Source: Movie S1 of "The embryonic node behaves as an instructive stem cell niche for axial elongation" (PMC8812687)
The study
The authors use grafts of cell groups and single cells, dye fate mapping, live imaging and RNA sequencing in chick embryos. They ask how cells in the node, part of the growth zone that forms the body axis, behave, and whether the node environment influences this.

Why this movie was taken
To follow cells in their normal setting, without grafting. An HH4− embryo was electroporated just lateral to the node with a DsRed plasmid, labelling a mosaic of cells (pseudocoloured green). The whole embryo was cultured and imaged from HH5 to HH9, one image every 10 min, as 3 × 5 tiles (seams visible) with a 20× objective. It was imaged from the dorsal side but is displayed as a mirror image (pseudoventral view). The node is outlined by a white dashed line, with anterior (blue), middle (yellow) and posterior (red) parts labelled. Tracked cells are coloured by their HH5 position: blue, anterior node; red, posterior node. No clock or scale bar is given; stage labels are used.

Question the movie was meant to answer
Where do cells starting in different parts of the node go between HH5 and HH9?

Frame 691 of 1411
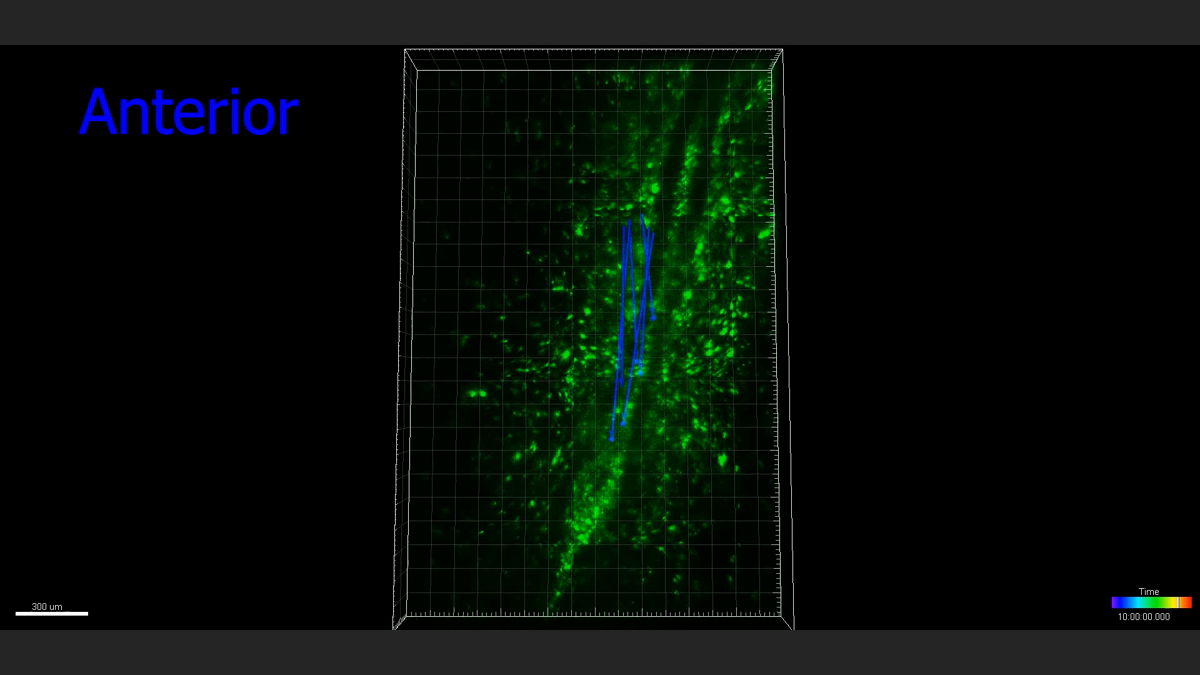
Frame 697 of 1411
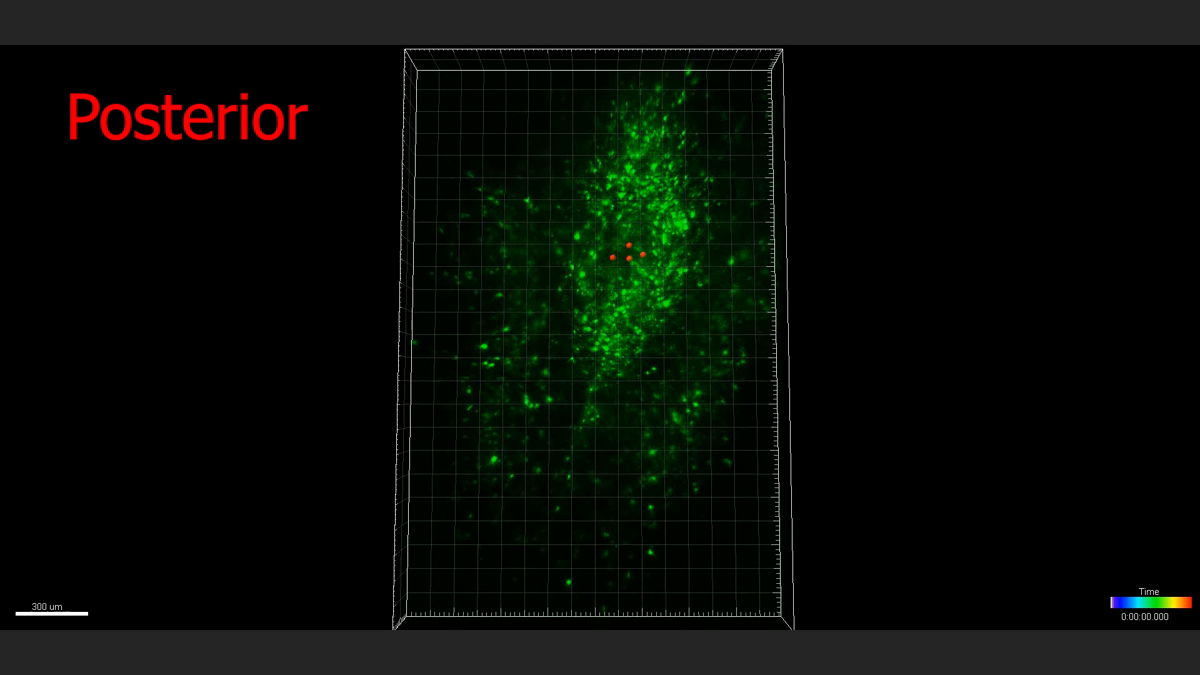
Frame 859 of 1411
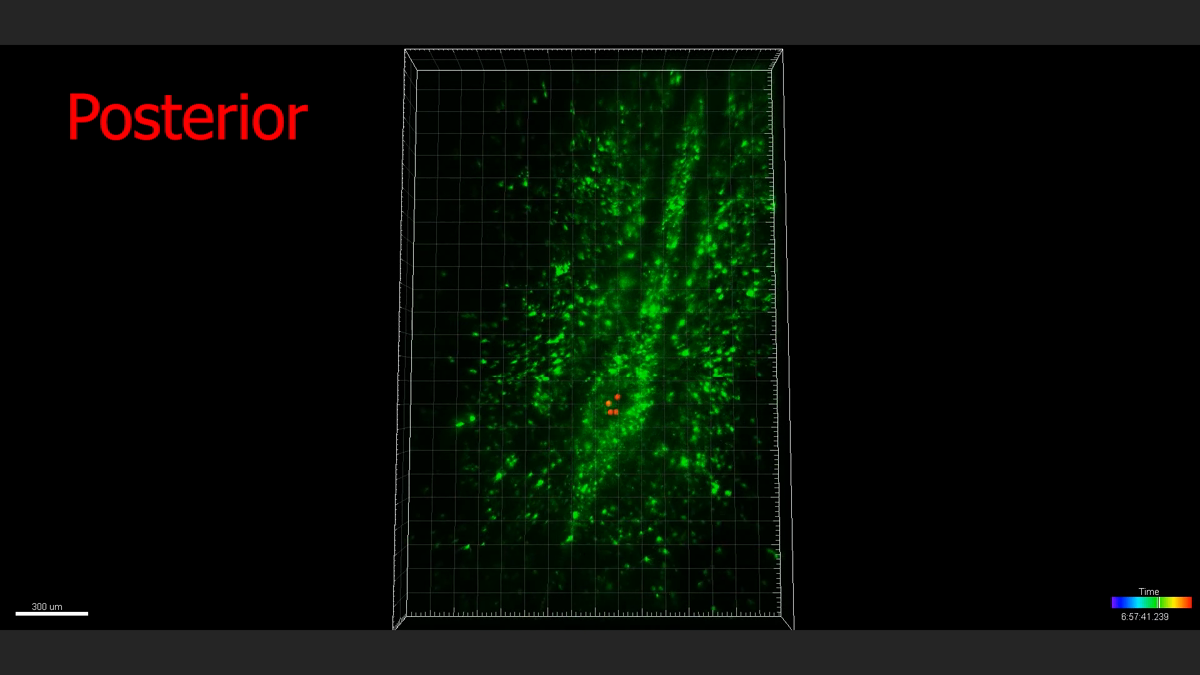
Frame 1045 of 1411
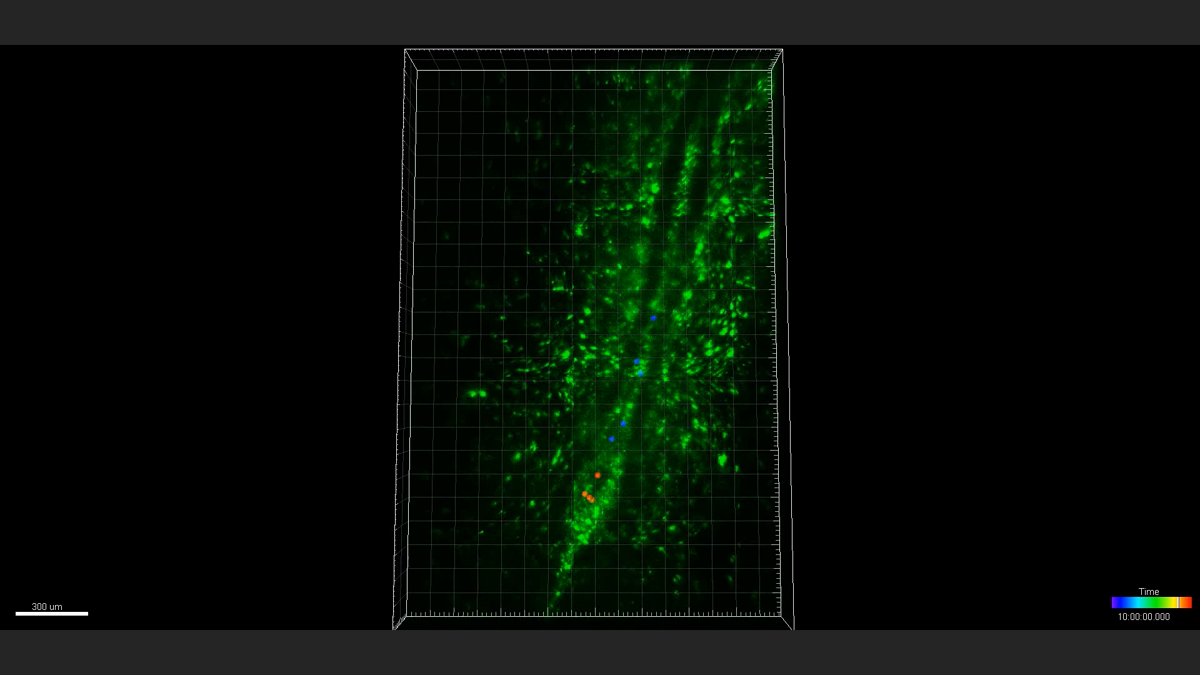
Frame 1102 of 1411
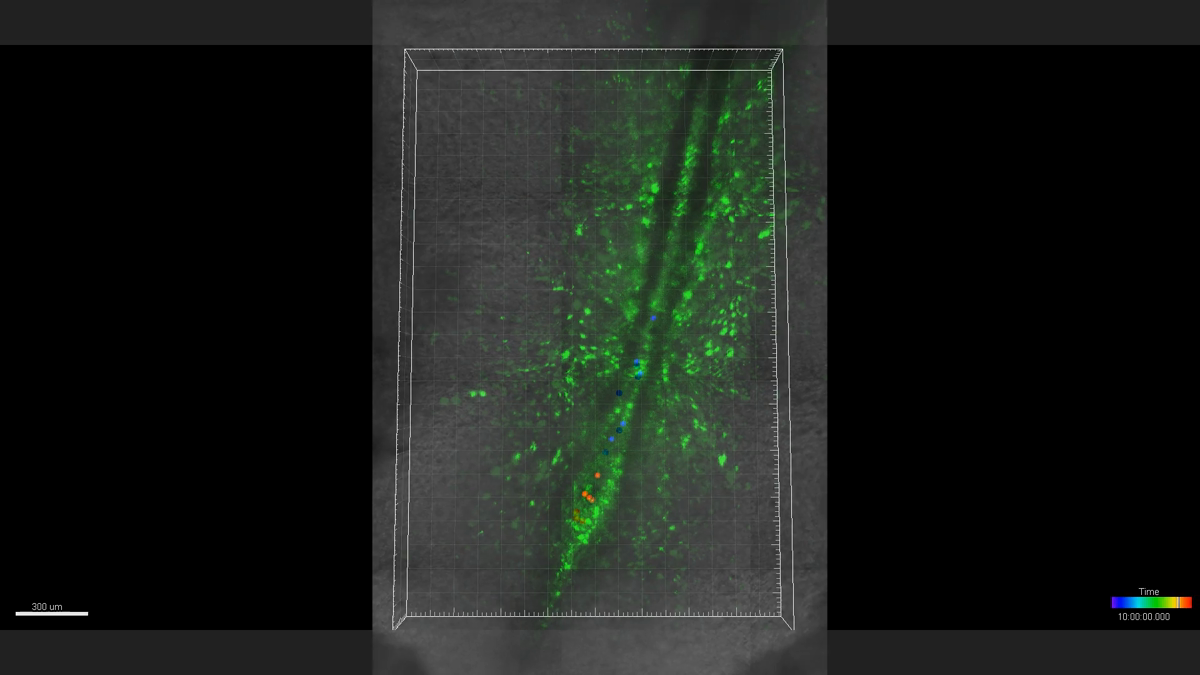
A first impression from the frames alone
Resident cells converge on the midline with almost no matching extension. From 0 to about 7 h the posterior group narrows from about 130 to 40 µm but keeps a length of about 60 µm. Planar convergent extension would be expected to lengthen it markedly, as it does the anterior group. The missing area suggests that neighbours leave from between these cells, that the tissue thickens, or that cells constrict apically or move in depth. This would make the posterior node mechanically distinct from the tissue just ahead of it, and could be how residents are kept together.

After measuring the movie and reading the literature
Rear node cells narrow first, lengthen later
In the one chick embryo filmed, four marked cells at the back of the node crowded towards the midline for about six hours without spreading lengthwise, then spread to about one and a half times their starting length by ten hours, mainly because one of the four moved away from the other three.

Residents are cells that stay in the posterior node while their neighbours are laid down as axis. The first reader saw four tracked residents squeeze together without lengthening, and suggested a mechanically distinct niche. Three things limit any answer: there is one embryo; depth and cell shape are not shown; and the discs could not be shown to sit on identifiable cells (0 of 4 clearly beat shifted positions; selected bright cells do).

Seen: all four displayed tracks converge. Along the embryo axis the group narrows from 118 to 40 µm in 7 h, with length mostly 55-72 µm. The frame range given runs to 10 h, when the group is 104 µm long. Convergence comes first and extension later; 1 of 4 cells moves ahead while three stay bunched. Tracked anterior cells spread from 62 to 232 µm in about 6.6 h.

Flow of all labelled tissue was measured as the comparison, including a run without red discs. Tissue 75-150 µm ahead stretches 2.8-5.5 fold by 6.8 h, tissue at the residents about 1.5, tissue 75-150 µm behind about 0.8, while all narrow. This places the residents on a gradient, with the streak behind showing convergence without extension more strongly than they do. It argues against a mechanism peculiar to the niche.

Several measurements weaken this. The four cells are near the 10th percentile of tracer quartets from their own region (29). A patch re-centred on them stretches about 1.4-fold in the first 5 h (21), more than the fixed tracers (1.15-1.18). Extension reappears 225 µm behind (21). The flow method loses 30% of area in an area-preserving test (23); roughly corrected, area at the residents is 0.8-0.95, against 0.44 for the four cells. The reader's own refutation, that surrounding tissue extends while these four do not, is therefore partly met, and the 'missing area' in the node is not confirmed. It is clear only behind.

I favour position on the gradient (0.5), with a low-end sample (0.3) explaining part or all of the size. Ingression or thickening as the cause behind the node is inference. Tissue motion itself is sound: flow follows the disc centroid within 1-2 px to 7 h, though it lags by about 7 px at 10 h (18).

The source paper shows endpoints in Fig. S5 (7) and no time course or strain in the passages read (3, 8, 25). The nearest known work, PMC8260230 (34), already describes graded convergence and ingression along the chick streak, though limited in its anterior epiblast. What remains new is a time course for four cells and a rough strain profile of one embryo.

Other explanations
1. Unrepresentative sample: four hand-chosen cells, three starting in a nearly transverse row. FOR: near the 10th percentile of tracer quartets; surroundings stretch 1.5-1.8 by 6.8 h and about 1.4 in 5 h when re-centred; area about conserved after correction. AGAINST: fixed tracers also extend little to 5 h (1.15, width 0.47). Probability as main cause 0.3.
2. Special mechanical state of the resident niche (constriction, thickening, neighbours leaving). FOR: rear 3 of 4 cells stay within 10-47 µm lengthwise. AGAINST: tissue 75-150 µm behind shows the effect more strongly. No height or apical data. 0.07.
3. Tracking, projection or display artefact. FOR: track-lock test negative for 4 of 4 discs; uneven hops at frames 838-847; layers superposed. AGAINST: flow follows the disc centroid within 1-2 px to 7 h and median tissue flow is smooth over the hops. 0.13.
4. Midline cell death or exit of neighbours: not testable here; an untested version of the cause in the best explanation.

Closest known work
Nearest: PMC8260230 (opened), chick streak from HH5: posterior-to-anterior gradient of convergence speed and ingression, anterior streak following the node. Same: graded convergence and loss along the streak. Differs: epiblast only, speeds not strain, node residents not singled out, and limited convergence in the anterior streak where this all-layer flow shows strong narrowing.
PMC8812687 (source, opened): same cells, endpoints only; cites Mathis et al. (not opened).
PMC13192143 (opened): midline convergence extension during node regression; says full-thickness time-lapse of node cells is still needed.
PMC11519809 (opened): organizer stem zone; apical constriction and ingression in the streak; no node strain in the passages read.
Left as new: only the time course for these four cells and a rough strain profile of one embryo.

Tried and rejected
First disc tracker collapsed onto touching discs. Second swapped identities at frames 838-847, so affine determinants after 6 h in a check are wrong; replaced by a check. Leakage of red discs into the flow: rejected, the blue run agrees. Whole-tissue or seam jump at 838-850: rejected, median flow is smooth; the hops are in single discs. Raw flow area loss taken literally: rejected after the synthetic control. Mapping single cells under the discs: failed. Searches found no resident-cell strain measurement in the open literature; non-open papers were not searched.

